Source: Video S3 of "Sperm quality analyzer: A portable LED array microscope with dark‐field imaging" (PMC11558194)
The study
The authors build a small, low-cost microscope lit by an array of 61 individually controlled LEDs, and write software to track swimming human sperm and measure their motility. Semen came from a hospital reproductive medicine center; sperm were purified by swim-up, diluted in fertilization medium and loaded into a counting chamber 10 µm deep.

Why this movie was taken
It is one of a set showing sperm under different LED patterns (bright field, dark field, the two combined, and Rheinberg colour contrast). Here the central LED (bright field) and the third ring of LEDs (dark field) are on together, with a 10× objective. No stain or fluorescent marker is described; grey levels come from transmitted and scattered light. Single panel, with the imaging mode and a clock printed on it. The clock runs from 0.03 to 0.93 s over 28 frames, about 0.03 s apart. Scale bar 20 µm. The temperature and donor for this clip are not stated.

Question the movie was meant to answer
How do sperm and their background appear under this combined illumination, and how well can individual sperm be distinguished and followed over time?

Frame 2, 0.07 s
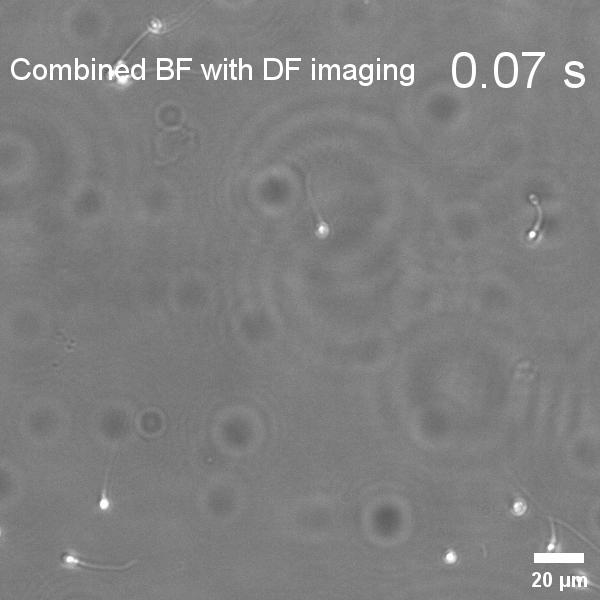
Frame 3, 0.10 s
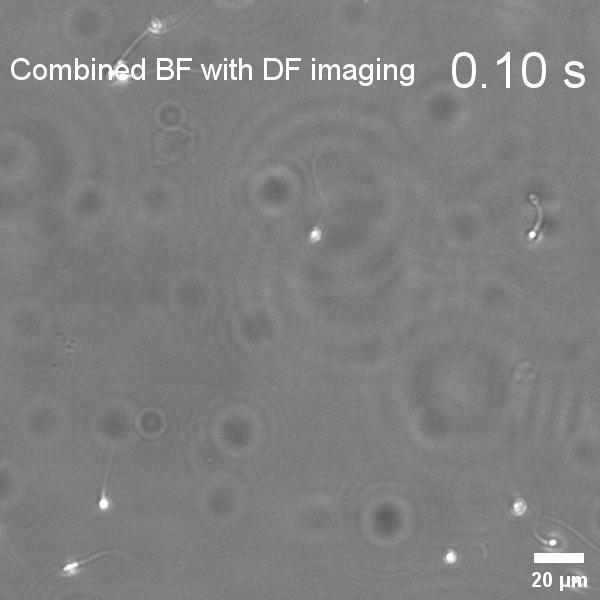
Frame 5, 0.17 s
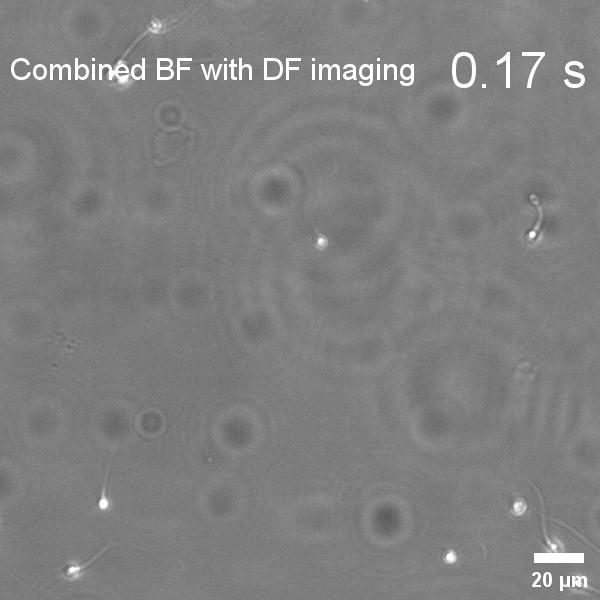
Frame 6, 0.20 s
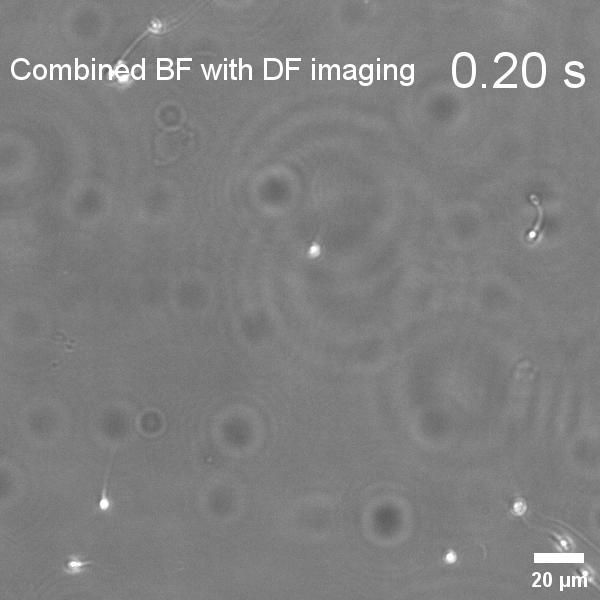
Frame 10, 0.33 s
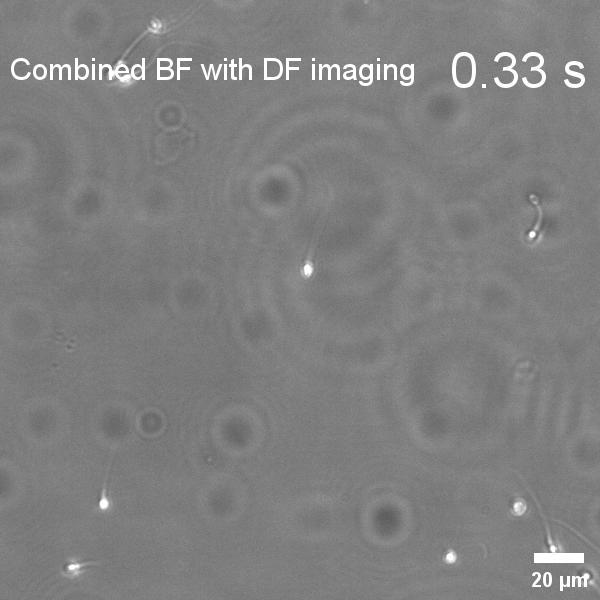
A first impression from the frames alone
The three-frame rhythm slips slowly, which suggests a beat near 10.2 Hz or its alias near 19.8 Hz rather than exactly 0.1 s. Seen: I read head positions by eye from the contact sheets and grouped them into three families (frames 4, 7, 10...; 5, 8, 11...; 6, 9, 12...). The steps change steadily. The sideways step from the bright, tail-bowed frame to the next falls from about 6 px (near 4 µm) at frames 4-5 to about 1-2 px by frames 22-26. Its advance rises from about 0 to about 3 px. Over the same period the advance in the next step falls from about 4-5 px to slightly backward. Heading turns only about 15-20°, and the third step does not rotate the same way, so a rigid turn of the track does not explain all of this. Inference: the beat phase slips about 60° in 0.7 s relative to three frames, an offset of about 0.2 Hz. The slip would also explain oddities in the notes: the bright off-phase head at 0.70 s, the bright head at 0.87 s and the wider bend at 0.90 s. The summary treated the rhythm as a plain 0.1 s repeat. The slip samples intermediate phases, so one beat could be rebuilt stroboscopically from a slow recording.

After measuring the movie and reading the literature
One sperm's beat drifts against camera frames
In one swimming human sperm the side-to-side rhythm repeats almost, but not exactly, every third picture, consistent with about 10.2 tail strokes per second at 30 pictures per second, so successive repeats show slightly later stages of the stroke.

The decisive test, a recording of such a cell at 100-200 frames per second, is not available, so the beat rate below rests on one cell and about nine strokes.

A sperm swims by sending bends down its tail, and each stroke swings the head sideways. In this 30-frame-per-second clip the central swimmer almost repeats itself every third frame. The first reader saw the repeat drift and proposed a beat near 10.2 Hz, or 19.8 Hz seen through aliasing.

Tracking supports the drift. Against the local heading, the first sideways step shrinks from about 8 to 4 px and the third swings from -1.7 to +6 px. A free fit gives 10.18-10.22 Hz; a strict three-frame pattern fits about twice as badly, even when rotated with the path. Strict simulated patterns never reached this frequency, and the truly periodic clock digit returned 10.00.

Other details fail. Only three of six step trends are significant, the path turns about 35 degrees rather than 15-20, and the total slip is about 45 rather than 60 degrees and mostly late. A drifting 10 Hz rhythm fits only moderately worse, so a changing rate remains possible. Head brightness does not follow the phase well.

Ordering frames by phase makes the tail change smoothly and improves prediction of left-out head positions, although the frequency came from the same frames. Read at 10.2 Hz, the tail wave runs from head to tip up to about 27 um; at 19.8 Hz it would run backward. Since most animal sperm send bends to the tip, 10.2 Hz is favoured by inference. Of four dark-field cells, two gave that direction with good fits, one weakly, and one gave none. The forward surge near 9.7 Hz roughly matches a folded twice-per-beat motion expected at 9.6 Hz. Published human beats near 19-20 Hz keep the other alias alive at about 15%.

No second cell shows the slip: 0 of 21 fitted cells in three other movies beat near 10 Hz. The varied rates argue against a camera-wide cause, but the hertz value depends on the camera truly running at 30.

The paper reports only motility averages; Figure 3c samples this cell every ninth frame without comment. Head-to-tip waves and frame-rate errors are known. What remains is one modest example of unfolding a slow clip, testable by thinning the authors' 100-frame-per-second recordings.

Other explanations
1. Exact three-frame rhythm plus turning path: against, SSE 104 vs 54.7 and tail phase shifts. For, the turn is larger than the reader thought. About 5%.
2. Alias near 19.8 Hz: for, published human beats are about 19-20 Hz in low-viscosity medium or tethered cells, and head position alone cannot distinguish it. One free fit of a tail point (24-28 um) also landed on 19.84 Hz, the mathematical mirror of 10.16 at this sampling. Against, tip-to-head wave required. About 15%. A 40.2 Hz alias has the right direction and is dismissed only as implausible; about 1%.
3. Changing rate or waveform around 10.0-10.4 Hz instead of a constant offset: for, windowed phase is flat then slips in head and tail; chirp F=8.9 and 5.3 at two tail points; drifting 10 Hz model is only moderately worse. Against, head F=3.8 and other tail points 3.0 and 2.6 are weak. About 40%, as a refinement of the slip.
4. Camera timing: a dropped frame would jump phase about 120 deg, not seen. A true rate near 29.4 fps would make the beat 10.0 Hz but leave the slip against frames. The supplement admits set and actual rates can differ. Affects the hertz, not the slip.
5. Rolling or out-of-plane motion contributing to the rhythm: not separable in this single view; brightness gives no clear support.

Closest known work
Nearest: PMC5680276 (opened in passages): human sperm bends travel from mid-piece to tip, fundamental near 20 Hz plus second harmonic, tethered cells at high speed. Same: travelling wave and harmonics. Differs: this is one free swimmer at 30 fps, about 10.2 Hz.
PMC6613345 (opened in passages): beat frequency of free human sperm from direct flagellar tracking, median 19 Hz in low viscosity, 10 Hz in high viscosity; head-based beat-cross frequency does not measure beat frequency, a caution for head-only fits here.
PMC9178357 (opened in passages): 30 fps misestimates cilia beat; advises 3-4 times the beat frequency. Cilia, no slip reconstruction.
PMC7692530 (opened in passages): frame rate alters donkey CASA measures; no beat phase.
PMC13667705 (not opened; title and opening): equivalent-time sampling of vibrations, the same sampling idea outside biology.
Left as new: only the application to one sperm in a 30 fps clip, with wave direction used to choose between aliases. Seven searches found no such sperm example, within openly licensed titles and abstracts.

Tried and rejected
Exact period-3 pattern fixed, rotating with heading, or freely rotating: about twice the SSE. Explaining head-brightness oddities by slip: not supported. Finding another near-10 Hz cell: 0 of 21 in three other movies. The second cell in this movie fitted 6.4 Hz with R2 0.64, too poor to use for slip. Tail tracing beyond about 28 um not trusted. Direction check failed in dark-field cell A (lag goes up and down, R2 0.04-0.24). One script failed midway and was corrected (then 22). Down-sampling a dark-field cell to create a known alias was not run: few calls remained, and 28 frames leave about nine after threefold thinning.

